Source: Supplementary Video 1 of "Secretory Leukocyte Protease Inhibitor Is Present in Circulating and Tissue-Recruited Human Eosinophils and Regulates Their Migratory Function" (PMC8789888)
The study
The authors examine secretory leukocyte protease inhibitor (SLPI) in human eosinophils from healthy donors and from patients with allergy-associated diseases, and test what added recombinant SLPI does to these cells in vitro.

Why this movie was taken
It is one of two migration assays. Eosinophils from healthy donors' blood were purified by magnetic sorting, placed in uncoated 96-well microscopy plates and incubated for 15 min in RPMI with 10% FCS (left panel, "Control") or the same medium plus SLPI (right panel, "SLPI"; 20 µg/ml in the paper's text, printed as mg/ml in the frame), then gently spun at 50g for 3 min. Greyscale images at 10x, no fluorescent marker mentioned; one frame per 16 s for 30 min at room temperature. No clock or scale bar visible. White asterisks are author annotations for cells scored as migrating: elongated, adherent and showing any movement during the recording. Caption text fills the lower left.

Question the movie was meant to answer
Does pretreatment with SLPI affect the migratory behaviour of eosinophils?

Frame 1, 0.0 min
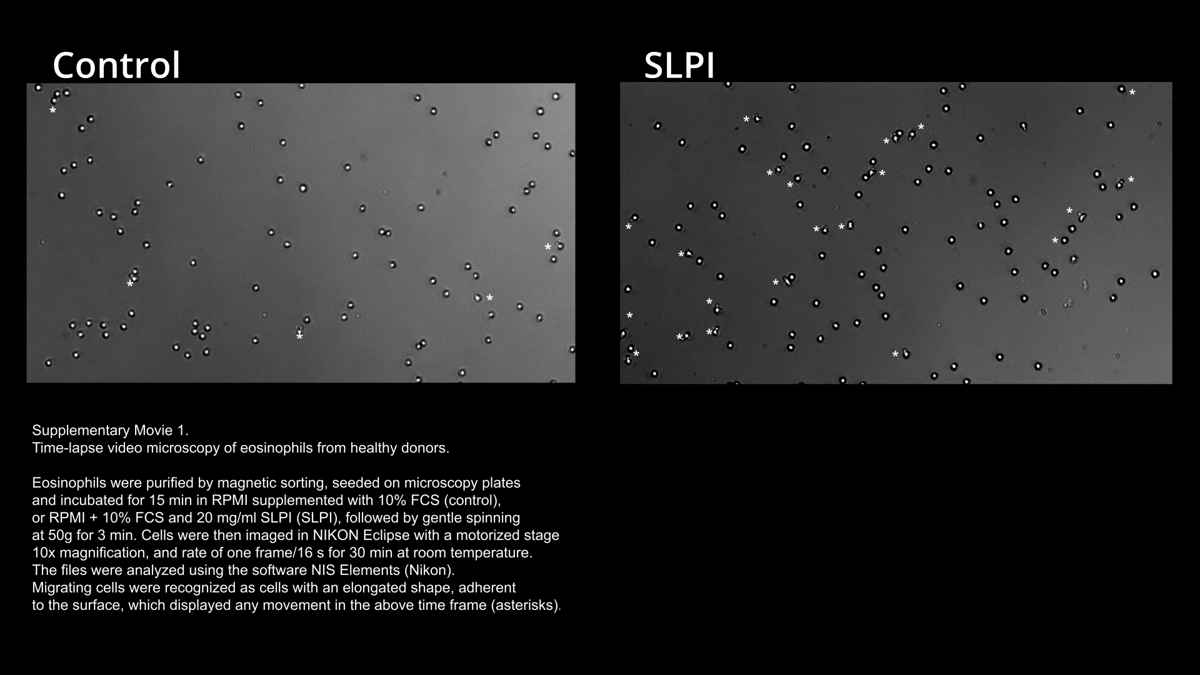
Human blood eosinophils are granulocytes that circulate as rounded cells and leave vessels by crawling. In other work, activation by signals such as eotaxin or IL-5 polarises them (PMC7910834): actin polymerisation pushes out a leading edge, integrins such as Mac-1 grip the substrate, and myosin contraction draws in the rear. Here, purified cells rest on uncoated plastic in serum-containing medium with no described chemical gradient, so the assay probes adhesion, polarisation and undirected motility rather than chemotaxis. SLPI is known as an inhibitor of serine proteases such as neutrophil elastase, with additional effects on cell signalling; the test is whether 15 minutes of exposure changes how readily eosinophils start crawling.

At the start, most cells in both panels are round, compact and highly refractile, consistent with resting, poorly spread eosinophils. In the SLPI panel, however, most of the marked cells are already elongated or carry small protrusions, suggesting that polarisation began during pretreatment or settling. Twenty-one SLPI cells carry asterisks against five controls. The SLPI field is somewhat fuller, with roughly a hundred cells against eighty, so the share marked is about a fifth against one in sixteen. Those marks reflect scoring over the whole recording, and some marked cells still look nearly round; this single frame shows shape, not movement. The pale, low-contrast remnants are possibly flattened or damaged cells.

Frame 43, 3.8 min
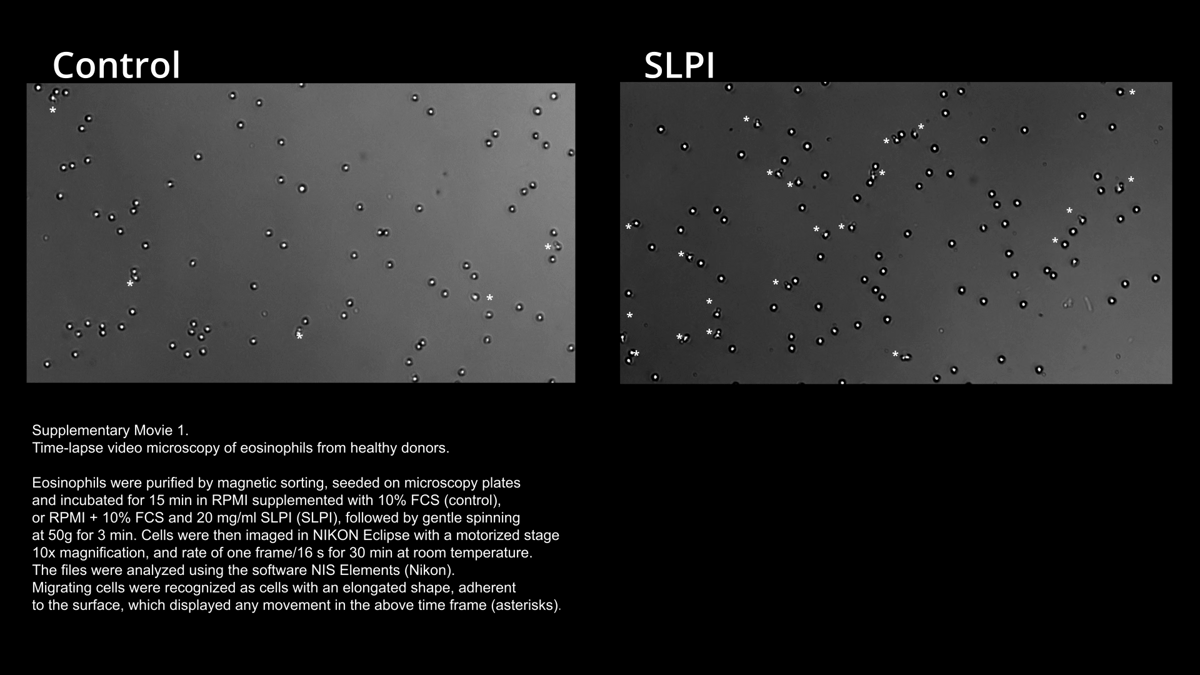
Most eosinophils in both wells remain compact and rounded, with no sustained crawling over these first minutes. In the control, unmarked cells keep nearly the same spacing, and their small shared shift is better explained by stage or fluid drift than by motility. The few marked control cells keep an irregular outline and stay close to their starting positions, so they are probably reshaping their cortex with little net traction.

In the SLPI well, several polarised cells reshape strongly without leaving their places. A spindle-shaped marked cell pressed against a round neighbour shortens into a compact, knobbed body by about 3 min. Near the lower edge, a tapered marked cell stretches into a two-lobed form by 3.8 min. A third, unmarked cell loses its single tail and is round by about 2 min. Protrusion and retraction, probably driven by actin turnover, are therefore already running side by side, but no persistent front carries a cell away. The interval does not yet show faster migration with SLPI; any difference so far lies more in how many cells are polarised. Room temperature probably slows both groups.

One pale remnant moves farther than nearby cells, which favours loose cell debris over a firmly spread cell.

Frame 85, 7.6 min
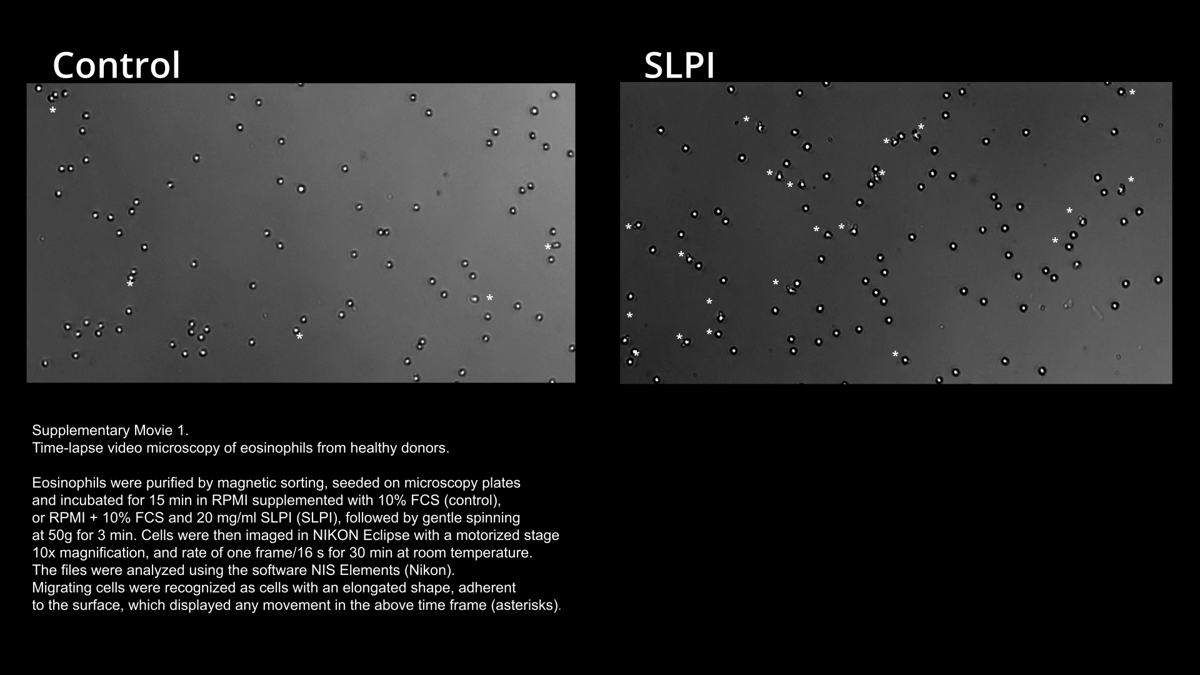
Several marked eosinophils now lose their polarity, in both wells, before any of them has crawled far. In the control, two marked cells keep an irregular or elongated outline while their spacing from round neighbours barely changes. The third, near the lower edge, carries a protrusion until about 4.5 min and is compact and round by about 5 min; it then separates only slightly from the cell beside it, little more than the shared drift. These cells probably turn over actin at the edge without coupling it to enough adhesion for net traction.

In the SLPI well, a marked cell near the lower edge goes from a two-lobed form to compact and round by about 7 min, and another, on the opposite side of the well from the pale remnants, rounds up at about 6 min. Polarity can therefore be given up within a minute or two: the cells may have withdrawn a protrusion or released their grip, although tilting could look similar at 10x. The marked cell above that second one stays irregular, and a marked cell near the upper edge keeps changing outline. Most unmarked cells stay round, so any SLPI response involves only a subset. The pale remnant again moves and turns independently, strengthening the debris reading.

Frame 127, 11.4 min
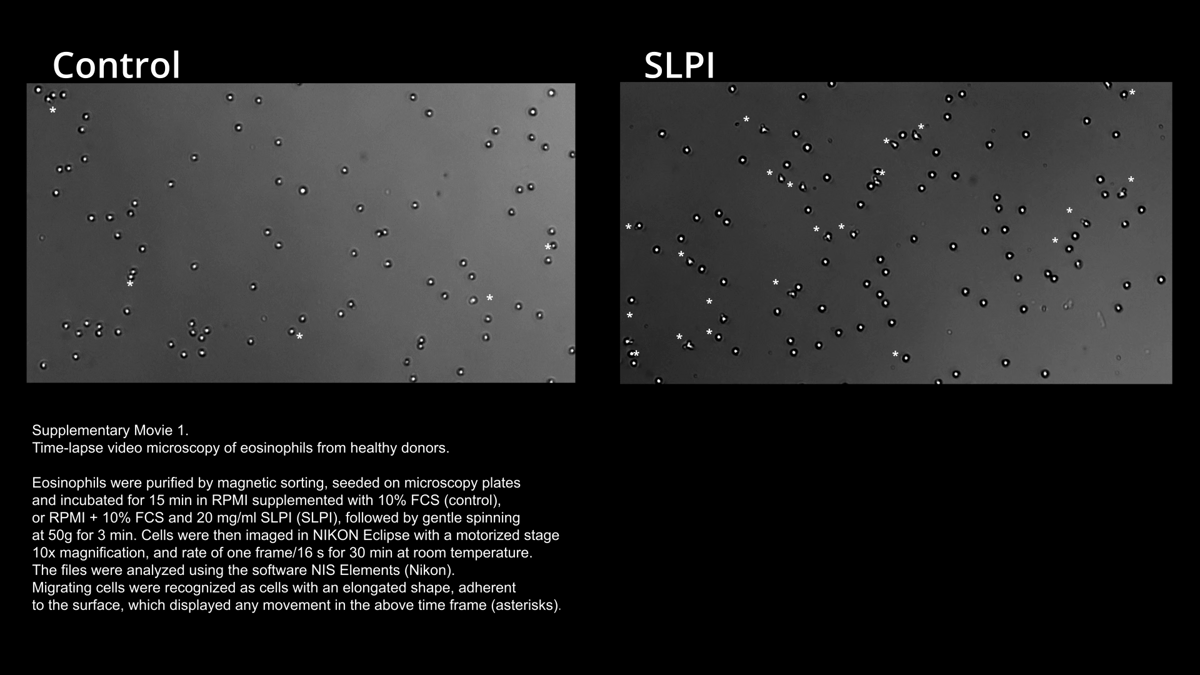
No eosinophil yet crawls convincingly, and what separates cells now is mostly who stays polarised. In the control, the marked cell near the lower edge is already compact and round; it moves about a third of a cell width away from its round neighbour. It shows no front or tail while it does so, and pairs of unmarked round cells drift apart by similar amounts, so passive drift explains the shift at least as well as crawling. A second marked control cell, at the side edge, loses its elongated outline at about 9.5 min and stays compact without leaving its neighbours. It has probably retracted a protrusion, so reversible polarity is not specific to SLPI; tilting remains possible. A third marked control cell remains elongated.

In the SLPI well, a marked cell near the upper edge draws out into an elongated body from about 10 min and moves roughly a third of a cell width away from the round cell it started against. Here the separation coincides with elongation, which makes a short active pull more plausible, although its size is also within what round pairs show. Beside it, another marked cell becomes triangular and holds its place. SLPI is still associated with more scored cells, not visibly faster ones.

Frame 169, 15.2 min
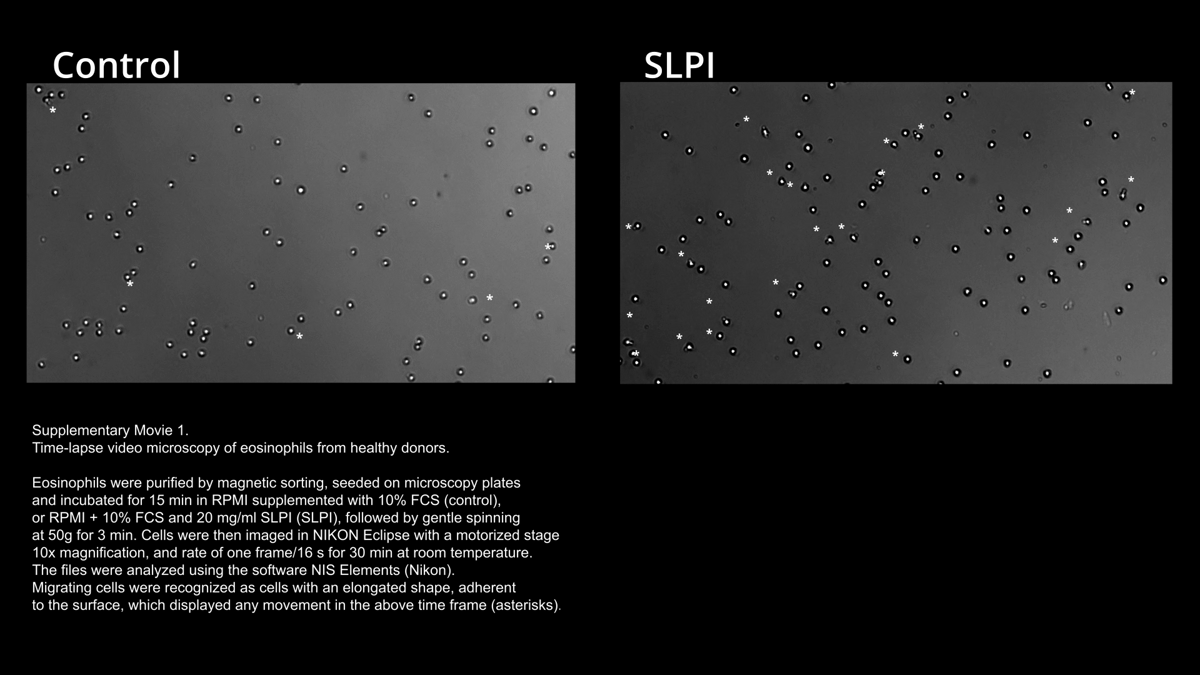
Polarised eosinophils in the SLPI well keep remodelling their surface with little travel. The marked cell near the far side edge lengthens from an irregular outline into a tapered shape by about 14.6 min, then becomes irregular again, while its distance from its round neighbour barely changes. Near the upper edge, a triangular cell becomes more irregular by the end and moves only slightly, while the elongated marked cell beside it shortens and is round by about 15 min. Protrusions therefore form and collapse within minutes, probably because actin-driven extensions are not stabilised by durable adhesions or a single dominant front.

On the opposite side of the well, a marked cell that has stayed irregular since the start moves about a third of a cell width closer to two round neighbours that lie on the same side of it. That is too little to tell from uneven drift so far, but its shape fits an active cell.

Several round SLPI cells drift a little while some irregular ones nearby hold position. The irregular cells may be gripping the plastic more firmly, although the drift is uneven and small.

In the control, the rounded lower-edge cell keeps its spacing from its neighbour. Halfway through, SLPI is associated with more polarised cells, not clearly faster migration.

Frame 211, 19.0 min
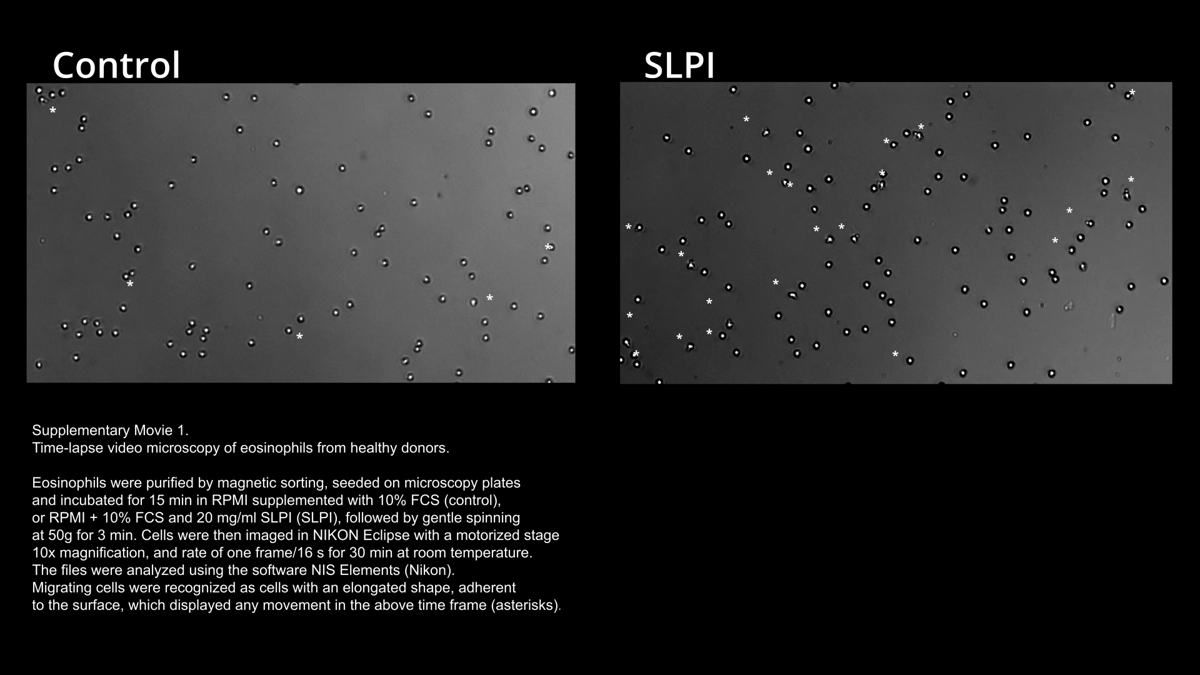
Eosinophils in the SLPI well keep cycling between compact and extended shapes without this becoming sustained crawling. The marked cell near the far side edge is irregular at first, draws into a compact form by about 17 min, then lengthens again by 19 min. Its body remains beside the same round neighbours, so polarity has probably collapsed and reformed with little net traction. The triangular cell near the upper edge lengthens around 18 min, then shortens, also without leaving its neighbour. Retraction is therefore not a permanent return to rest for these cells; at 10x, some of the apparent rounding could still be tilt. The marked spindle cell, which had compacted earlier, is drawn out again as well.

Several round SLPI cells near the lower edge drift together by a fraction of a cell width, while the triangular cell barely shifts. That one cell is probably well attached. The contrast does not extend to the group: marked and round cells are displaced by about the same small amount, near a fifth of a cell width.

The irregular marked cell on the opposite side of the well continues to edge toward its two round neighbours.

Control cells remain mostly compact. The rounded lower-edge cell keeps its spacing within the local drift, so nothing suggests crawling there.

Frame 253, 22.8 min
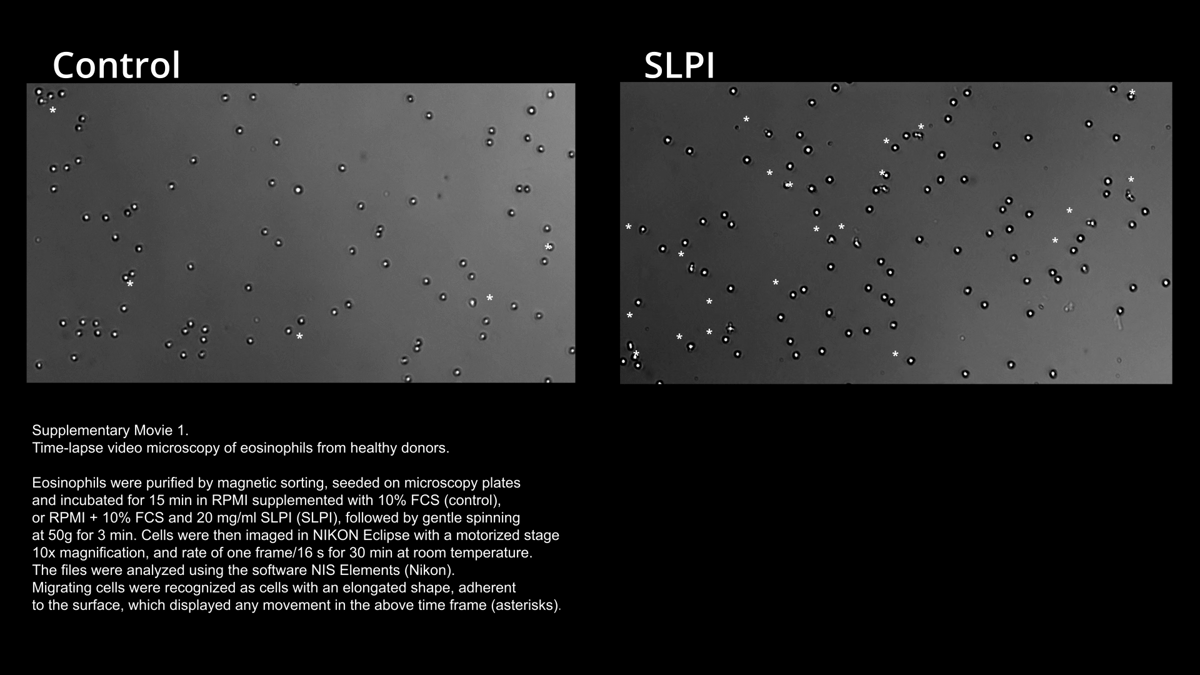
In the SLPI well, polarised eosinophils still extend, pivot and retract, mostly in place. In a trio near the upper edge, the marked irregular cell swings round the round cell below it while staying in contact with it, and its gap to the other round cell widens by a fraction of a cell width. That other cell is not itself scored; it has merely drifted under the fixed asterisk, so its own drift may account for much of the widening. The irregular cell is best read as holding one contact and pivoting on it.

The marked cell near the far side edge ends tapered, still beside the same round neighbours, so renewed polarity has again not produced travel. The marked spindle cell, extended at 19 to 21 min, shortens and is round by about 22 min. On the opposite side of the well, the persistently irregular marked cell sends out several short protrusions and comes slightly closer again to its two round neighbours, so its slow approach probably reflects real crawling. Some unmarked round pairs also loosen slightly, probably through passive rocking, so small separations alone do not establish it.

Control cells keep their spacing. The contrast remains in how many cells remodel, with little sign of fast migration.

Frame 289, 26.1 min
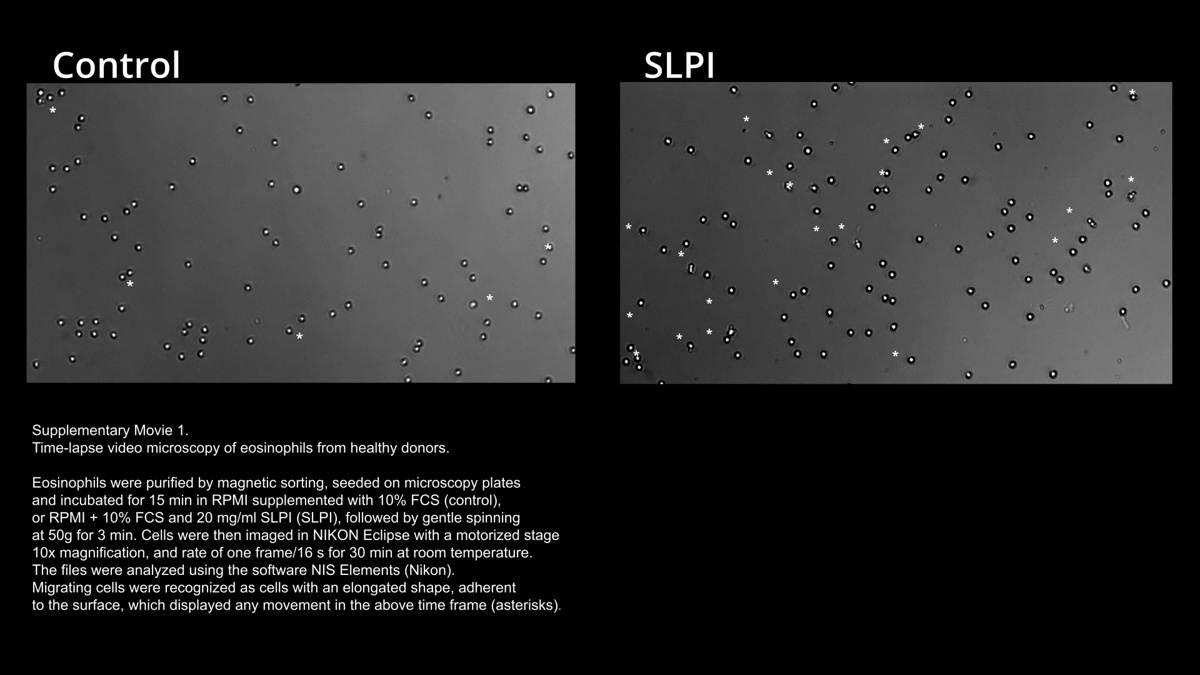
On the side of the SLPI well away from the pale remnants, the eosinophil that has slowly approached its round neighbours now reaches one of them. It lengthens at about 24 to 25 min with a protrusion against the round cell, and the gap between their centres closes by about a third of a cell width to near contact. It stays irregular throughout and gains on two round cells at once, so crawling by protrusion and traction is more likely than passive rolling.

Elsewhere in this well, retraction and pivoting dominate. Near the upper edge, an elongated marked cell shortens into a compact body by about 26 min and ends against the round cell beside it, probably by pulling in an extension, helped by that neighbour's drift. At the far side edge, the repeatedly reshaping cell loses its tapered outline again, the same reversible polarity seen before. Another marked cell on that side, two-lobed since about 15 min, swings at about 24.5 min from a level to a slanted orientation and keeps it, without moving off. It was a single elongated cell earlier, so it is probably one cell pivoting on an adherent end.

The trio's irregular cell stays beside its round partner. Control cells keep their spacing within drift.

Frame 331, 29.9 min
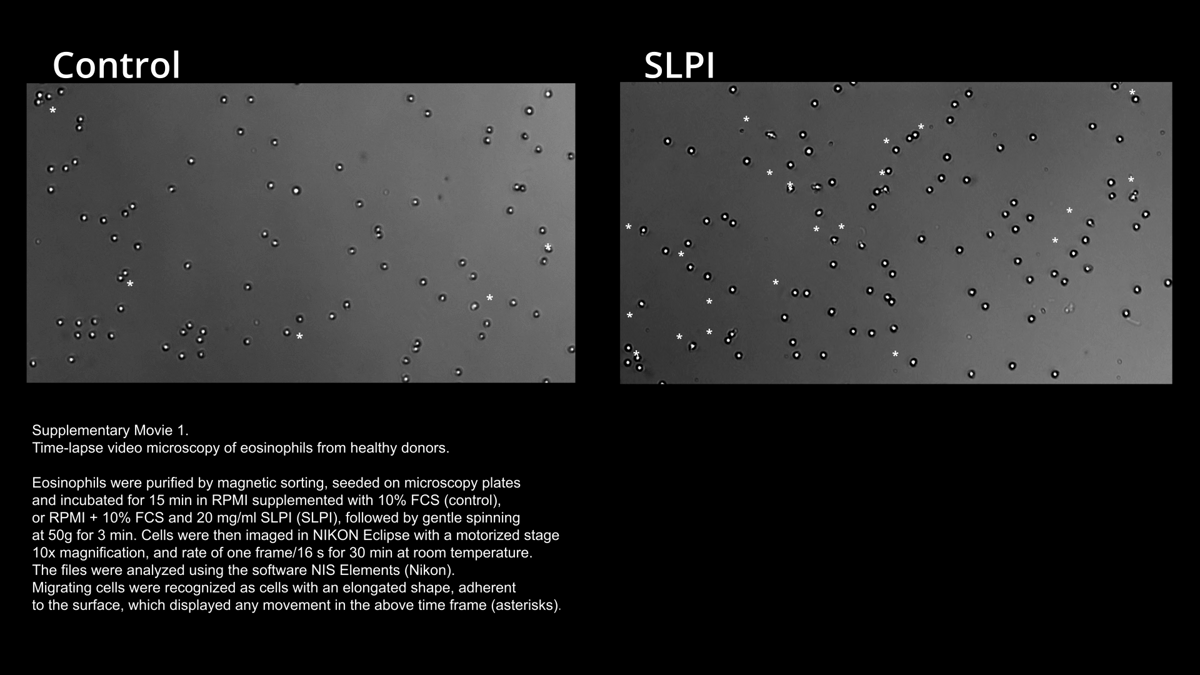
Polarised eosinophils in the SLPI well are still active at the end, but several scored cells are now round. Near the upper edge, the marked cell that shortened stays compact, pressed against its round neighbour; the pair could pass for one elongated cell. The two-lobed cell near the far side draws its lobes together into a compact body by about 28.8 min, and the tapered cell beside a pale remnant also shortens. In contrast, the trio's irregular cell holds its round partner with a short process, the far-side cell broadens again, and two marked cells on the opposite side stretch into long, irregular forms. Extension and retraction are therefore not synchronised.

The cell that crawled to its round neighbour keeps touching it, with a protrusion on the far side. Over the recording it has travelled about one cell width beyond the local drift.

Control cells mostly stay round and keep their spacing within the shared drift. 

Across the half hour, SLPI is associated with more eosinophils that polarise and remodel, and a few of these shift by about a cell width. Because the scoring counts any movement by an elongated adherent cell, this supports wider motile activation rather than faster migration. With one field per condition, the movie cannot show whether protease inhibition or another SLPI action is responsible.

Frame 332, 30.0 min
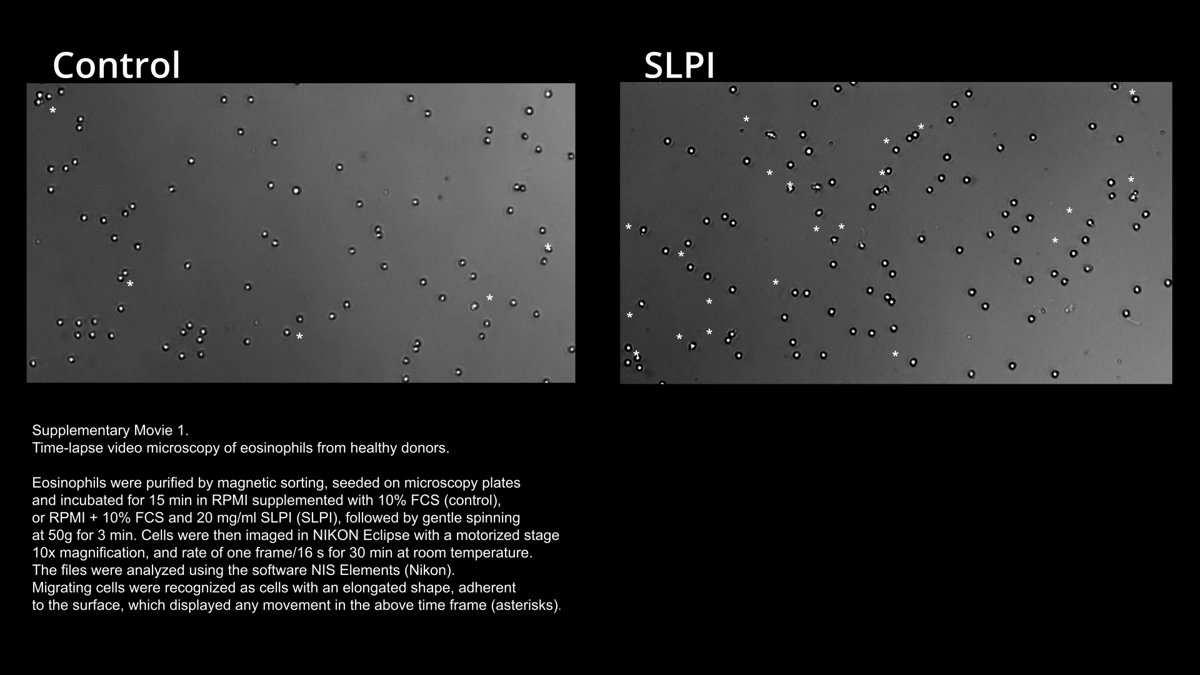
The eosinophils show no change here because this frame repeats the previous camera image, so it carries no information on how stable the protrusions are from one moment to the next. The last view still gives the end state. In the SLPI well, about half of the scored cells remain elongated or irregular, including the far-side cell, the trio's cell attached to its round partner, and the cell that reached its round neighbour. Others that began polarised have become as round as their unmarked neighbours. Control cells are mostly round.

The recording therefore ends with some SLPI-treated cells still polarised while most of their neighbours remain round, and the earlier reading stands: more cells engaged in shape change, and only slow, short displacement in a few of them.

